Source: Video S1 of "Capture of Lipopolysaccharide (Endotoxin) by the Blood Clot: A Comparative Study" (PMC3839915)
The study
The authors compare blood clots of horseshoe crab, lobster, human and mouse, and test whether and how the bacterial toxin lipopolysaccharide (LPS, endotoxin) interacts with them.

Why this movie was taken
It is the test in a living animal. An artery of the cremaster muscle of an anaesthetised wild-type C57BL/6J mouse is filmed by intravital microscopy. The vessel wall is injured with a focused laser to provoke a thrombus; the caption puts the injury at 5.5 s into the record (unclear whether this is playback time or the printed clock). Grey: transmitted light. Red: Alexa Fluor 647 anti-CD41 Fab antibody, marking platelets. Green: Alexa Fluor 488-labelled E. coli O55:B5 LPS. Both were introduced through the jugular vein. Yellow: red and green overlap. Colours are pseudocolour; the printed scales span only one grey level (red 407-408, green 918-919), so colour may act mainly as a threshold. Single panel; printed clock 0 to 6 min 36 s; scale bar 10 µm. Flow direction is not stated for this video.

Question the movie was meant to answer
Where and when, if at all, do the LPS and platelet signals appear after laser injury, and how do they relate to each other?

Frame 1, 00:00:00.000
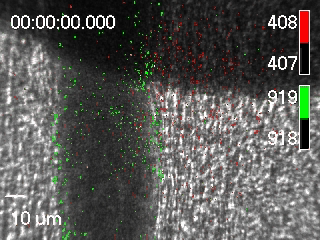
This is a small artery in living cremaster muscle. Blood fills a lumen roughly 45 µm wide, dark in transmitted light probably because haemoglobin in the streaming red cells absorbs, between brighter walls and muscle. It meets a second dark channel at a corner, either a branch point or a crossing vessel. Normally the endothelium keeps platelets quiescent by releasing nitric oxide and prostacyclin and by hiding tissue factor and collagen. In other laser-injury studies, damage activates the endothelium and generates thrombin, so platelets adhere and aggregate within seconds to minutes while fibrin forms. CD41, the αIIb subunit of the platelet fibrinogen receptor, marks platelets whether resting or activated. The experiment asks whether circulating LPS joins such a clot, and whether it goes where the platelets go.

At clock zero the artery holds no thrombus: no compact CD41 mass sits on the wall or narrows the lumen. CD41 signal is only sparse specks, many over tissue outside the lumen, so much of it is probably threshold noise rather than single platelets. LPS specks are also scattered, but gather loosely along both wall margins and at the corner. That could be LPS bound to endothelium or wall autofluorescence, so it is the baseline to compare against. The two signals scarcely overlap.

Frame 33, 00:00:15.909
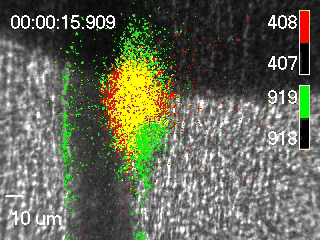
The laser-injured wall becomes thrombogenic, and platelets build a thrombus there within about ten seconds. The timing suggests that 5.5 s refers to the printed clock: LPS signal begins to gather at the corner and adjoining wall at 6 s and is dense by 8 s, while CD41 is still near background. CD41 rises inside that patch at about 9 s, some 3 s after LPS, and forms a compact mass jutting into the lumen by 14 s, probably through thrombin-driven adhesion and αIIbβ3–fibrinogen bridging.

LPS therefore appears first, perhaps binding damaged endothelium or early fibrin, although laser-induced autofluorescence or a more sensitive LPS threshold could give the same lead. The signals now overlap in the core, but platelets alone form the luminal rim and LPS alone extends along the wall, so simple bleed-through is unlikely.

The lumen just beyond the thrombus also narrows by a quarter to a third as both walls move inward, probably smooth-muscle constriction. LPS-channel signal on the opposite wall rises severalfold after the injury too, so not all of it is thrombus-bound.

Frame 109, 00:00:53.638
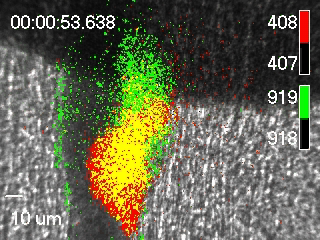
The thrombus does not simply grow: platelets build up, are lost and accumulate again. CD41 first extends from the corner along the wall, until about 28 s. It then shrinks to a thin core by 42 s, mainly by losing the luminal platelet-only rim. Loosely held outer platelets probably detached, though no embolus is seen leaving and contraction could contribute. By 54 s a larger mass has built up, its bulge roughly 30 µm further along the artery and leaving a gap of only about 10 µm. This shift suggests flow away from the corner.

LPS outlasts platelets at the original corner, so its signal there cannot depend only on platelets still present; bound LPS, fibrin association or laser-damaged wall could explain it. Yet LPS also enters the new bulge where lumen was previously nearly clear, and static wall autofluorescence cannot explain that. Platelets still lead at the luminal rim, so LPS probably enters or binds after they aggregate, although thresholding could exaggerate the lag.

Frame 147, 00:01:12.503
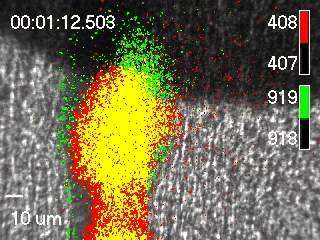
The thrombus is dragged along the artery, stretches out, and then rebuilds at the injury. Between 57 and 60 s the luminal bulge slides away from the corner, leaving a thin core there joined to a CD41-rich mass that runs out of view downstream. The area of CD41 in view falls by only about an eighth, so this is displacement rather than a seen embolus, although pieces could have broken off beyond the field. It strengthens the idea of flow away from the corner. The bulge at 54 s may likewise have been partly displaced thrombus rather than wholly new accumulation.

Within about 4 s platelets rebuild at the corner, and by 72 s they leave only about 5 µm of lumen beside the opposite wall. The injury site evidently remains thrombogenic, probably through continuing thrombin generation.

LPS rises alongside CD41 in the rebuilt core, but the downstream mass becomes mostly platelet at 59 to 60 s. It stays LPS-poor for several seconds while barely moving, and gains LPS only gradually, again with a platelet-only luminal rim. Progressive LPS binding or trapping fits, though increasing thickness crossing the LPS threshold could look similar.

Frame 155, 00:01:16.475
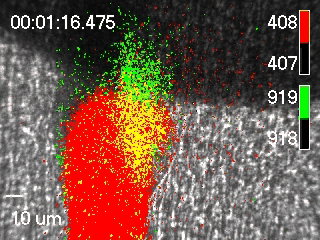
The thrombus creeps along the artery for about 3 s, then most of it seems to break loose within one second. Until 15.5 s past the minute, the mass bulges against the opposite wall and fills out the narrower stretch beyond it, carrying LPS with it. By 16.5 s the upstream CD41 face has slipped back only about 5 µm, but platelet signal spans nearly the whole artery below. LPS overlap persists only in a core on the injured wall. Near-occlusion probably raised the drag on the mass until its attachments failed, while platelets nearest the injury held.

Platelets are unlikely to have lost LPS this fast. If the channels are exposed in turn, CD41 may catch the mass as it lets go and LPS the vessel after it left. Fresh LPS-poor platelets pouring in are a less likely alternative. The LPS-poor mass at 60 s is a different case, because it stayed poor in LPS for seconds while nearly still. The LPS retained at the corner again marks the most firmly anchored part.

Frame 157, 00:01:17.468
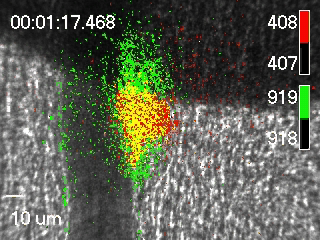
The artery clears the obstructing platelet mass within a second, so the failure seen at 16.5 s past the minute was true embolisation. CD41 signal that spanned the downstream lumen is gone, too fast for contraction or dissolution, and the mass has most likely been carried off by blood flow. About 20 µm of lumen is open again beside the broadest part of the thrombus, and the whole lumen is open beyond it. A core roughly 45 µm long stays on the injured wall at the corner, probably held by thrombin-driven platelet packing and fibrin, though fibrin is not labelled.

That core matches where LPS already overlapped CD41 a second earlier. This favours in-turn channel exposure, with LPS recorded after the mass had moved on, although LPS-poor platelets passing through would also fit.

The platelet-only luminal rim is lost, and LPS alone now fringes the core upstream and along the wall just downstream. LPS there, unless it is autofluorescence, may be bound to injured wall or fibrin rather than to platelets.

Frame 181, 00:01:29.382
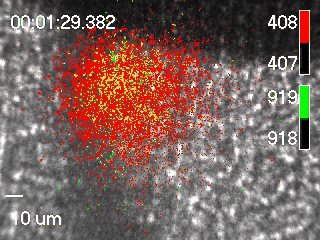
The thrombus probably remains at the injured corner, but the cremaster shifts about 20 µm and leaves focus between 18 and 21 s past the minute, so the brief near-disappearance of both signals is not evidence of another embolus. Muscle grain and vessel edges blur just as CD41 and LPS thin into scattered specks, and they stay fully blurred through 28 s.

At 29 s CD41 is suddenly dense again across a broad mass reaching well into the lumen. The jump comes within one second, just as the muscle grain starts to sharpen, so returning focus explains its suddenness. The mass does look larger than the core left before the blur, so platelets may have been recruited onto that thrombogenic core while it could not be seen, as in the earlier rebuilding. Defocus still inflates its apparent width, so I would not call the artery occluded.

LPS reappears mainly as sparse overlap within the central CD41 mass, consistent with LPS still in the clot. Its weaker signal and lost LPS-only fringe need not mean release: blurring can push dim LPS below threshold, and newly added platelets may also carry little LPS.

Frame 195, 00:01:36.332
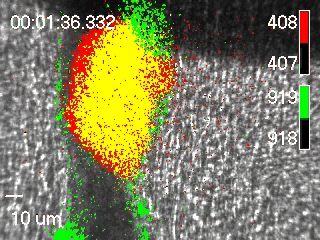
The platelets did rebuild a large thrombus on the injured corner while focus was lost. With muscle grain sharp again by about 31 s past the minute, CD41 forms a mass almost 80 µm long, against the roughly 45 µm core left after embolisation. It leaves only a few micrometres beside the opposite wall, yet tapers downstream into open lumen, so the clot is again exposed to high drag.

LPS fills most of this mass within one second of refocusing, so its weakness at 29 s was mainly blur, not release. Over the next 5 s the platelet outline changes little, lengthening slightly downstream, while LPS overlap spreads outward and fills in. Continued LPS binding or trapping would explain this, though finer focusing may contribute. A platelet-only luminal rim persists, probably newer platelets.

LPS without CD41 reappears at the upstream corner and strengthens along both walls downstream, including a compact body on the uninjured wall about 80 µm beyond the corner, a stretch the tissue shift has newly brought into view. Endothelial binding or autofluorescence therefore remains possible. No embolus is seen leaving.

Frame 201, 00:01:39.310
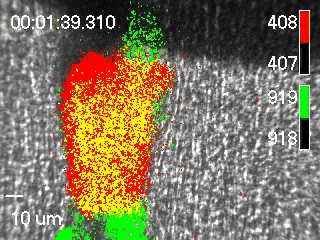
Drag is pushing the near-occlusive thrombus bodily downstream, and its attachment to the injured wall appears to be yielding. In 3 s the upstream face of the platelet mass advances about 13 µm and the downstream face about 19 µm, reaching roughly 6 µm/s upstream, so this is sliding with some stretching rather than recruitment. The tapered downstream face becomes blunt as platelets fill the lumen from wall to wall, probably plugging flow and raising the pressure across the clot. A CD41 shoulder at the corner barely moves, so the plug is also shearing around an anchor there. It has not visibly broken away.

LPS overlap thins through the plug, leaving a platelet-only upstream cap and LPS-only signal beyond its downstream front. If LPS is exposed after CD41, an accelerating clot would produce an offset in this direction, making LPS loss unnecessary. At the average speed the lag would give only about 3 µm, however, so the roughly 10 µm offset needs a jerk between exposures; new binding or trapping ahead of the plug remains possible. LPS at the upstream corner stays put but becomes sparser, suggesting a partly wall-bound pool, unless it is autofluorescence.

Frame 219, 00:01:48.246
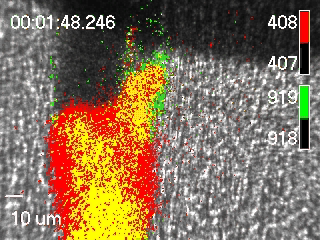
The occlusive plug slides further along the artery, then nearly jams instead of breaking free. Its upstream platelet face advances about 20 µm by 41 s past the minute, then only about another 5 µm over 7 s. A CD41 strap still joins it to the corner, so that anchor, friction against the walls and the narrower artery ahead probably share the load. The downstream end has left view, so loss there cannot be judged. The uninjured wall is pushed outward by several micrometres, also upstream of the plug, probably because pressure builds behind it, although tissue shift or muscle relaxation may contribute.

LPS overlap thickens once the plug slows, and the platelet-only upstream cap thins, supporting an exposure lag over LPS loss. The platelet-only sides persist even when nearly still, so the lag does not explain them. Downstream overlap may partly be wall signal the plug slid over.

Sparse CD41 appears upstream of the corner as LPS there fades, perhaps newly adhering platelets.

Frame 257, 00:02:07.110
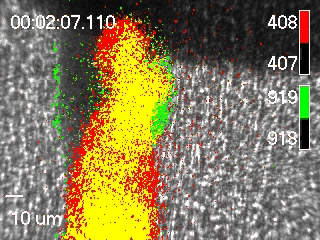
The plug yields further, then new thrombus grows on its upstream side. Until 57 s past the first minute its upstream face tilts and slides about 20 µm along the uninjured wall while the corner anchor holds. By 2 min 1 s much of the platelet-only shoulder is gone, probably swept downstream, though no embolus is seen leaving. The uninjured wall moves roughly 10 µm inward beside the clot, consistent with falling pressure, but the downstream lumen remains nearly filled.

By 2 min 7 s CD41 extends about 25 µm upstream of the corner. Sliding cannot explain this if flow runs as inferred, so circulating platelets probably join the sparse strand noted earlier, leaving about 20 µm of lumen open.

LPS fills this extension within seconds behind a platelet-only tip, supporting rapid binding or trapping after aggregation. However, LPS specks also rise briefly across the lumen at 2 min 1 s, and the tissue shifts, so a circulating pulse, background change or refocusing could contribute to the denser overlap.

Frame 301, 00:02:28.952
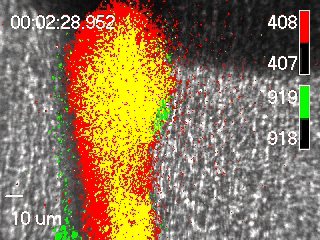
Circulating platelets keep enlarging the thrombus at the injured corner while its downstream part loosens from the opposite wall. From 2 min 11 s to 25 s, CD41 broadens gradually toward the uninjured wall, cutting the gap beside the corner from roughly 15 to 20 µm to about 5 µm. It also advances at least 4 µm upstream before that end leaves view. This slow, sideways and upstream growth fits recruitment better than sliding.

LPS overlap widens with the mass but stays behind a platelet-only rim, again fitting later binding or trapping, or a thickness threshold. Platelets also cover much of the LPS-only fringe at the corner, so its shrinkage need not mean LPS loss.

Between 25 and 29 s, the downstream mass narrows on the uninjured side, opening a roughly 10 µm gap and apparently a continuous thin channel. Erosion, clot contraction or another slip could explain this; no embolus is seen. An LPS-only patch now lies along that wall, either residue left by the clot, wall signal, or exposure lag.

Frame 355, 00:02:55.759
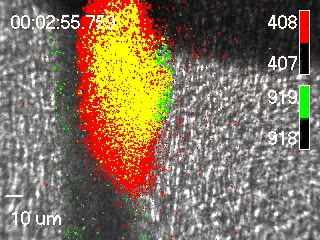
The thrombus slips once more, re-plugs the artery and then loses its whole visible downstream part. The side channel opened at 2 min 29 s was temporary: by 38 to 43 s platelets again fill the lower lumen to the uninjured wall while the clot's shoulder beside the corner recedes from it. This fits mass shifting downstream better than recruitment alone. Between 47 and 51 s that plug disappears, most likely embolised by drag. By 56 s the remaining clot tapers from the corner, perhaps through further erosion or contraction, with a 10 to 20 µm gap beside it and open lumen beyond. Its apparent upstream advance is mostly tissue shift.

LPS overlap leaves with the plug, exposing only sparse specks, so little of it was static wall signal. LPS persists in the anchored core and as a fringe on the injured wall. The new downstream face is platelet-only at first, so the break probably ran through thinner or LPS-poor thrombus, and overlap then creeps into it.

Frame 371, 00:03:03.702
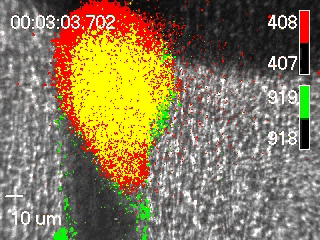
The anchored thrombus swells across the artery into a plug and closes the gap at the injury again. Over about 8 s its luminal edge moves about 12 µm toward the uninjured wall and ends slightly beyond the former line of that wall. Its downstream tip draws back about 5 µm relative to the corner. The upstream end is out of view until the last second, when its rounded edge just enters, so the mass is probably being pushed from upstream and compressed or folded against its attachment. Platelet recruitment probably adds bulk, and the movie cannot separate the two. Lumen remains open downstream, and no embolus is seen.

LPS overlap becomes denser and spreads through the downstream taper, consistent with continued binding or trapping, although thickening by compression could raise the signal too. A platelet-only cap roughly 15 µm thick remains upstream. At only a few micrometres per second, exposure lag cannot explain its full thickness, so LPS-poor, probably newer platelets or a thickness threshold are more likely. LPS without CD41 also strengthens along both downstream walls, suggesting wall-bound LPS or autofluorescence.

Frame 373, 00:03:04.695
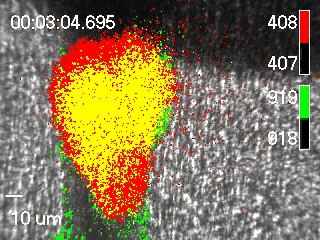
The thrombus stops merely compressing and slips: within one second its upstream face and downstream tip both move roughly 15 µm down the artery. Its length hardly changes, and the injured corner shifts only a few micrometres, so this is mainly sliding, not platelet recruitment. Drag and pressure behind the plug have probably overcome part of its grip. The CD41 mass presses against and slightly beyond the former line of the uninjured wall, suggesting that wall is pushed outward. It still touches the injured corner, a narrow wedge of lumen remains open beside its taper, and no embolus has left.

LPS overlap travels with the mass and spreads along its luminal side, but the tip beside the injured wall is platelet-rich and LPS-poor. Despite faster movement, the platelet-only upstream cap has not thickened and is thinner toward the injured side. Exposure lag therefore explains neither pattern well; uneven LPS binding or thickness thresholding fits better. LPS-only specks ahead of the tip could still include lag or wall signal.

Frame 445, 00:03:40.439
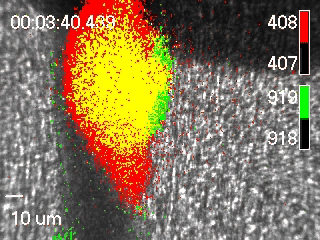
The artery repeats its cycle of plugging and clearing while platelets keep rebuilding at the injury. By 3 min 8 s the plug's upstream shoulder recedes from the uninjured wall and CD41 fills the lumen downstream, which fits sliding. A side gap opens between about 12 and 15 s past the minute but is closed again by 21 to 23 s. Just after 35 s the downstream mass gives way within about a second, probably embolised, and by 40 s open lumen lies beside a tapered clot on the injured wall. Meanwhile CD41 extends at least 10 µm upstream, despite little tissue shift and against the inferred flow, so this is probably recruitment.

LPS overlap is dense downstream until 30 s, then thins steadily from 31 to 35 s although CD41 still spans the lumen and the clot at the corner does not slide. Four seconds is long for exposure lag, so replacement or dilution of the LPS-rich mass by LPS-poor platelets is more likely, unless the downstream mass kept slipping. The LPS-rich anchored core survives, with platelet-only edges upstream, downstream and toward the lumen. LPS along the downstream walls has become sparser, arguing against purely static autofluorescence, while the LPS-only fringe at the injured corner is prominent again.

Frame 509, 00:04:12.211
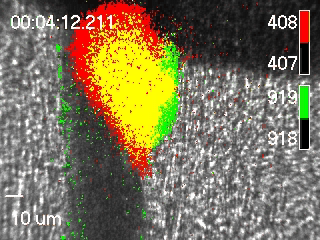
The anchored thrombus sheds or contracts its downstream tail, then lurches toward plugging the artery and partly pulls back. The platelet-rich, LPS-poor tip shortens by about 20 µm up to 56 s past the minute, only a few micrometres of which is tissue shift. By 4 min 2 s the clot's upstream end has moved into view, its luminal rim nearly reaches the uninjured wall and its tip lies almost 30 µm further downstream, so the whole mass has probably slid or deformed under drag.

This time it does not embolise: by 4 min 12 s the tip has retreated by about 25 µm and lumen has widened beside its taper, although its broadest part still lies within a few micrometres of the uninjured wall. The upstream end also moves back about 10 µm against the inferred flow. Elastic recoil or clot contraction could explain both, as could tip erosion with new upstream recruitment; no embolus is seen.

LPS stays in the anchored core and the injured-wall fringe, while platelet-only edges persist upstream, toward the lumen and at the tip. The LPS pattern thus follows the stable thrombus better than its changing margins.

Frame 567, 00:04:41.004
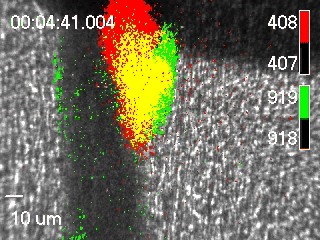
The thrombus consolidates gradually against the injured wall and reopens the artery without visibly breaking. From 4 min 12 s to 41 s its luminal edge recedes by about 16 µm, widening the gap beside its broadest part from a few micrometres to about 17 µm. Platelet-driven clot contraction, the actin–myosin pull through αIIbβ3 known from other work, could do this. Slow shedding from the surface, or mass shifting into the upstream end, which is cut off by the edge of view, could too. The tip also draws back by about 7 µm relative to the corner, beyond what tissue shift explains, which again fits contraction or erosion.

The LPS-rich core narrows together with its platelet-only luminal rim, so the clot is not simply peeling away LPS-poor outer platelets; contraction fits, although overall thinning below threshold would look similar. LPS stays dense in the anchored core, while the platelet-only upstream cap still lacks it after nearly 30 s. Uptake there is therefore slow or limited, or the cap is renewed. The LPS-only fringe on the injured wall changes little.

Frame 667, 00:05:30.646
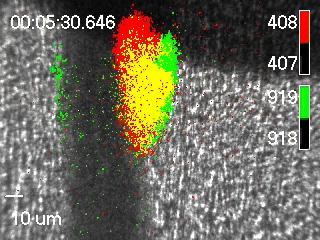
The thrombus keeps shrinking slowly, without visible embolisation. CD41 recedes from the lumen by about 7 µm over nearly 50 s, slowing toward the end, and the gap beside the clot's broadest part reaches about 24 µm. The downstream tip shifts by only a few micrometres relative to the injured corner. The upstream end is back in view and barely moves relative to the corner, so the clot is not thinning now by shifting its mass upstream. Platelet contraction with falling recruitment and surface shedding both fit; fading CD41 fluorescence could also shrink the outline. No new plug forms, suggesting platelet gain no longer exceeds loss.

LPS persists throughout the anchored core and in the injured-wall fringe, while the platelet-only upstream cap varies in depth but does not steadily fill, so LPS uptake there still looks limited or the cap is renewed. LPS also strengthens modestly on the opposite wall without platelets, so wall binding or autofluorescence remains possible.

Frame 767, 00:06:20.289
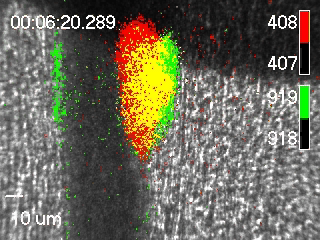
The thrombus has now settled into a stable, non-occlusive clot on the injured wall. Over 50 s its CD41 outline changes by little more than a tenth: it spans about 70 µm and leaves a gap of about 25 µm beside it. Platelet gain and loss probably balance, or recruitment has stopped and contraction is nearly complete; fibrin, unlabelled here, may help hold the core. No embolus leaves. The near halt in shrinkage weakens my earlier suggestion that fading CD41 label reduced the outline.

LPS remains throughout the anchored core and in the injured-wall fringe. The platelet-only upstream cap and LPS-only fringe fluctuate with tissue position and focus, most obviously around 6 min 13 s, but show no trend, so LPS is not steadily filling the cap even in a quiet clot.

LPS on the opposite wall also fluctuates, ending somewhat denser without platelets. A compact LPS-positive, CD41-negative body comes into view on that wall about 80 µm beyond the corner when tissue shifts, near 5 min 40 s and again near 6 min 14 s. It is at the same place as in earlier minutes, so it is fixed to the wall rather than circulating: wall-bound LPS, an adherent LPS-carrying leukocyte or autofluorescence are possible.

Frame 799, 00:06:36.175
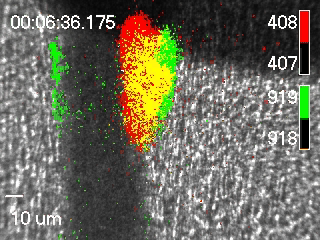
The thrombus remains stable and anchored as the record ends: over 16 s its CD41 mass stays about 70 µm long on the injured wall, beside a little over 25 µm of lumen, and sheds no visible embolus. The tip's apparent retreat of about 5 µm matches tissue shift at the corner. Platelet gain and loss therefore still look balanced, or both have nearly stopped.

LPS still overlaps platelets through the anchored core, lies without them along the injured wall, and is largely absent from the upstream cap. Small changes at these borders come and go, so they show no new uptake or release.

Across the movie, LPS gathers at the injury within seconds, enters rebuilt clot and persists after repeated platelet loss. It thus associates with the thrombus, but not equally with every platelet. Whether it binds platelets, fibrin or damaged wall, or is partly trapped, cannot be resolved here; thresholding and possible wall autofluorescence, also on the opposite wall, limit the comparison.

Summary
Laser injury makes the arterial wall thrombogenic. Known mechanisms are tissue factor-driven thrombin generation and platelet bridging through αIIbβ3 and fibrinogen, though neither thrombin nor fibrin is labelled here. LPS signal gathers at the injured corner from about 6 s, CD41 rises there from about 9 s, and CD41-marked platelets form a compact thrombus by 14 s. Platelets then repeatedly accumulate, slide along the artery and break away. At 57–60 s the bulge is dragged downstream with little loss from view. Large masses disappear at 1 min 16–17 s, 2 min 47–51 s and just after 3 min 35 s, most likely by embolisation under blood drag, while an anchored core survives and is rebuilt. Plugs span the lumen at about 1 min 39 s and for much of the period from then to 3 min 35 s. After 4 min 12 s the clot shrinks slowly without visible embolisation, consistent with platelet contraction or surface loss. From about 5 min 30 s it stays nearly stable, about 70 µm long, beside roughly 25 µm of open lumen. LPS remains in its core throughout, wherever focus allows it to be judged.

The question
The movie answers partly. Location is clear: LPS and platelet signals overlap in the injury-site thrombus, travel together in sliding plugs and persist in the anchored core (1 min 17 s, 2 min 7 s, 3 min 40 s, 6 min 36 s). Overlap is incomplete, with platelet-only margins and LPS-only signal along the injured wall. Timing is less certain. LPS precedes CD41 by about 3 s at first, but platelets usually lead in newly added clot. Threshold display, possible in-turn exposure and wall autofluorescence (LPS-channel specks are present at 0 s) limit the order. In-turn exposure can explain a one-frame mismatch at 1 min 16 s, but not LPS-poor platelets that persist for seconds, as near 1 min and 3 min 33 s. The movie shows association, not binding to platelets, and without LPS-free or uninjured controls it cannot show that LPS alters clotting.

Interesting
1. LPS occupies a core beneath an LPS-poor platelet shell and an upstream cap that stays about 17 µm deep in the quiet clot. In other laser-injury thrombi, tightly packed, P-selectin-rich platelets and fibrin lie beneath a looser shell (PMC7664321), and LPS binds fibrinogen in vitro (PMC5046953), so LPS may favour activated platelets or fibrin. The pattern is clear, but thickness thresholding could produce it. Test: unthresholded confocal imaging with P-selectin and fibrin labels, and an inert labelled dextran.

2. LPS-channel signal without CD41 lines the injured wall and also the opposite wall, where it rises after injury, is dense at about 30–55 s, is sparse or hidden during plugging, and strengthens again to the end (6 min 36 s). A fixed compact LPS-positive body also recurs on the opposite wall downstream. Endothelium or damaged matrix may capture LPS. I am moderately sure of the pattern, but unsure of its cause. Test: unlabelled LPS, free dye, endothelial markers, TLR4- or CD14-deficient mice.

3. The thrombus changes from repeated slip and loss to slow shrinkage and stability, perhaps as recruitment falls and contraction or fibrin strengthens its anchor. In venous disease, clots that contract poorly are linked to embolisation (PMC6524864), which fits this idea but does not test it here. I am confident of the sequence in this one vessel, not of the mechanism. Test: flow measurement, fibrin imaging, myosin or thrombin inhibition, and matched injuries without LPS.

